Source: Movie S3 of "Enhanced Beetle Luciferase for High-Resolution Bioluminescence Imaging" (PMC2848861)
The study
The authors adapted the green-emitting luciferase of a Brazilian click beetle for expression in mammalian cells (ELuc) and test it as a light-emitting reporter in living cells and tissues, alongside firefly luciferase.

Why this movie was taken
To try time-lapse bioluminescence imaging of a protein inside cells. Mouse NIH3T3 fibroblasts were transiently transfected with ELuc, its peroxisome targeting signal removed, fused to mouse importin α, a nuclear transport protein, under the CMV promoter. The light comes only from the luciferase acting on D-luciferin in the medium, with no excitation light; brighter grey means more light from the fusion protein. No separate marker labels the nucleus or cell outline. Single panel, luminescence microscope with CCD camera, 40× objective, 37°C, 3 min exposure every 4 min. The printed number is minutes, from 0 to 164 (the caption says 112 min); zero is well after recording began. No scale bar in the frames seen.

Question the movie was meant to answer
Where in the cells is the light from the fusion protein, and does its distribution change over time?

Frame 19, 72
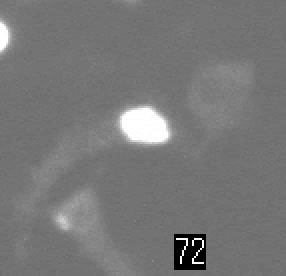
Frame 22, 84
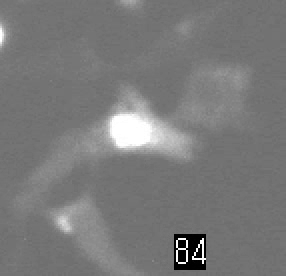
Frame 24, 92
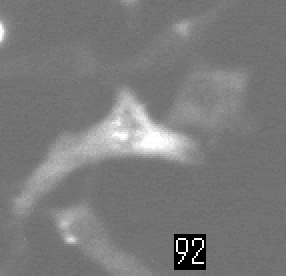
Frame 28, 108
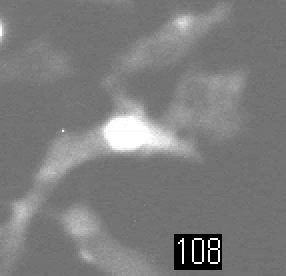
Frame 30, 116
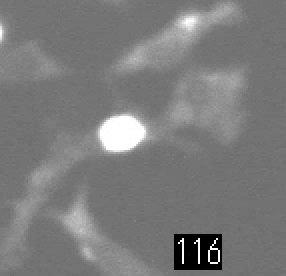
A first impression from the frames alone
One cell loads, releases and reloads its importin α fusion within about an hour, and keeps the second load. Seen: the oval starts to stand out at about 52 min and saturates by 64 while the rest of the cell dims. The fusion is back in the cytoplasm by 92. The oval refills from 104 and saturates by 108, then stays loaded to 164. Loading takes about 8-12 min, the first hold about 20 min and the second almost an hour. Established: importin α shuttles, and a weakened Ran gradient or stress can make it nuclear. Inference: import, export or retention seems to flip between two states in a living cell, rather than drifting as expression rises. The background predicts no reversal. Without a nuclear marker, body contraction could account for part of it.

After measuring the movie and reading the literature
A transport protein enters, leaves, re-enters one nucleus
In one of about six mouse cells in view, a glowing nuclear transport protein appeared to gather in the nucleus, spread back through the cell and gather again within about an hour, as the source paper already reports for this same cell.

Two tests the mechanism needs cannot be run: no marker shows nucleus or volume, and nothing reports Ran, importin β, CAS or envelope integrity. The other two movies carry promoter reporters.

Seen: in 1 of about 6 cells, an oval in the body brightens, empties and brightens again. Its centre-to-ring contrast is unchanged at 52 min and rises at 56, slightly later than the reader wrote. It is largely clipped by 64 min, and light elsewhere falls from 95k to 45k by 76. That light then climbs to 271k at 100 min and falls to 64k at 128 as the oval refills. The oval stays clipped to 164 min. Background is steady and no frame is repeated. The clip hides how much is held, and the rest of the cell takes about 16-24 min to empty the second time, so the quick loading is partly a display effect.

Of the other five cells, one loads once without releasing, one is cut by the frame edge and clipped throughout, and three show no bright oval. The claim therefore covers one cell.

Inferred: the oval is the nucleus. Targeted ELuc gives similar shapes, and the arms dim and reappear in place, which contraction would not predict. My earlier support from a dim nuclear zone after release is weaker than I stated. The zone covers under half of the oval at 96-100 min and is gone by 104, while the whole oval about equals the left flank. The right side also leads the left during release, 34% against 7% at 80 min, despite a greater distance. Both leave a transient envelope rupture open at about 15%. Against it, the release is gradual, peaking after about 24 min. A bright patch beside the oval at 92-104 min may be no more than a thicker part of the cell.

The cause is untested. A change in import, export or retention fits, but a two-state switch is not shown by one reversal with a clipped loaded level.

The nearest paper opened is the source itself. Its text and Figure 4 report this sequence in this cell, with the figure's clock 28 min behind, and give about 10% of luminescent cells as cycling, retention after two cycles, and Ran collapse or overexpression as possible reasons. It also cites reversible nuclear entry after UV in a study I could not open. Only the uneven return is unremarked in the passages read. The finding is confirmed, already in print, and scored low.

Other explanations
1. Transient nuclear envelope rupture and repair, about 15% for the release. For: return is led from one side (34% against 7% at 80 min), and the oval ends about equal to the left flank, as a leak would give; loss and regain of a nuclear reporter is known (PMC8657813). Against: a partial dim zone at 96-100 min, though cut-off dependent; release is gradual, about 24 min to its peak, no faster than reload. Not tested: no envelope marker.
2. Body contraction or thickening, about 6% as main cause. For: light sums over thickness; the oval drifts from (144,124) to (103,147); it may explain the bright right patch. Against: light outside falls about twofold in load 1 and fourfold in load 2, and the arms return in place. Not tested: no volume marker.
3. Local light chemistry (ATP, oxygen, luciferin), under 5%. A global change cannot brighten the oval while dimming the rest; a compartment difference is not excluded. Figure S7 shows ELuc light still rising with luciferin dose between 200 and 1000 µM, so local supply could matter.
4. Clipping or display, about 2% as the cause. Unclipped regions carry the result, but clipping exaggerates the all-or-none look.
5. Nucleus moving into the right arm and back, about 4%. The right patch is about 30 px away, smaller than the oval, and fades as the oval refills. Not excluded without a nuclear marker.
6. Division: no rounding or splitting seen.

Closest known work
NEAREST, opened: PMC2848861, the source. Same cell, frames and reading. Left as new: only the uneven return.
PMC2172376 (Miyamoto 2004; tried, not in the open collection): known only by title in a reference list. The source's ref 27, probably this paper, is said to show reversible nuclear entry of GFP-importin α after UV. Differs: imposed stress.
PMC3694919 (passages opened): stress sends importins α and β1 to cytoplasmic granules; cites nuclear retention of importin α under stress. No in-out-in cycle in the passages read.
PMC8657813 (passages opened): envelope rupture and repair with loss and return of mCherry-NLS. Similar outline; other reporter and cause.
PMC5106790 and PMC3942427 (openings only): NF-κB oscillations; a different protein.

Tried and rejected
Withdrawn from the first version: that the nucleus ends clearly dimmer than its surroundings and so counts against rupture. The dim zone covers under half of the oval at a 90% cut-off and vanishes by 104 min.
Withdrawn: that the second cell loads within 4-8 min; only its clipped area jumps that fast.
Corrected: light outside the oval first used a mask that changed with the oval; one fixed mask now covers every frame and gives a smaller load 1 fall, about twofold.
Failed or unused: script error; whole-cell mask merging neighbours; dim-zone search landing at the cell edge; right-cell nuclear minimum partly at its edge. The dim disc in the right cell is judged by eye only. Ten literature searches, matching titles and abstracts only, found no other spontaneous importin α in-out-in cycle, so absence is weak evidence.

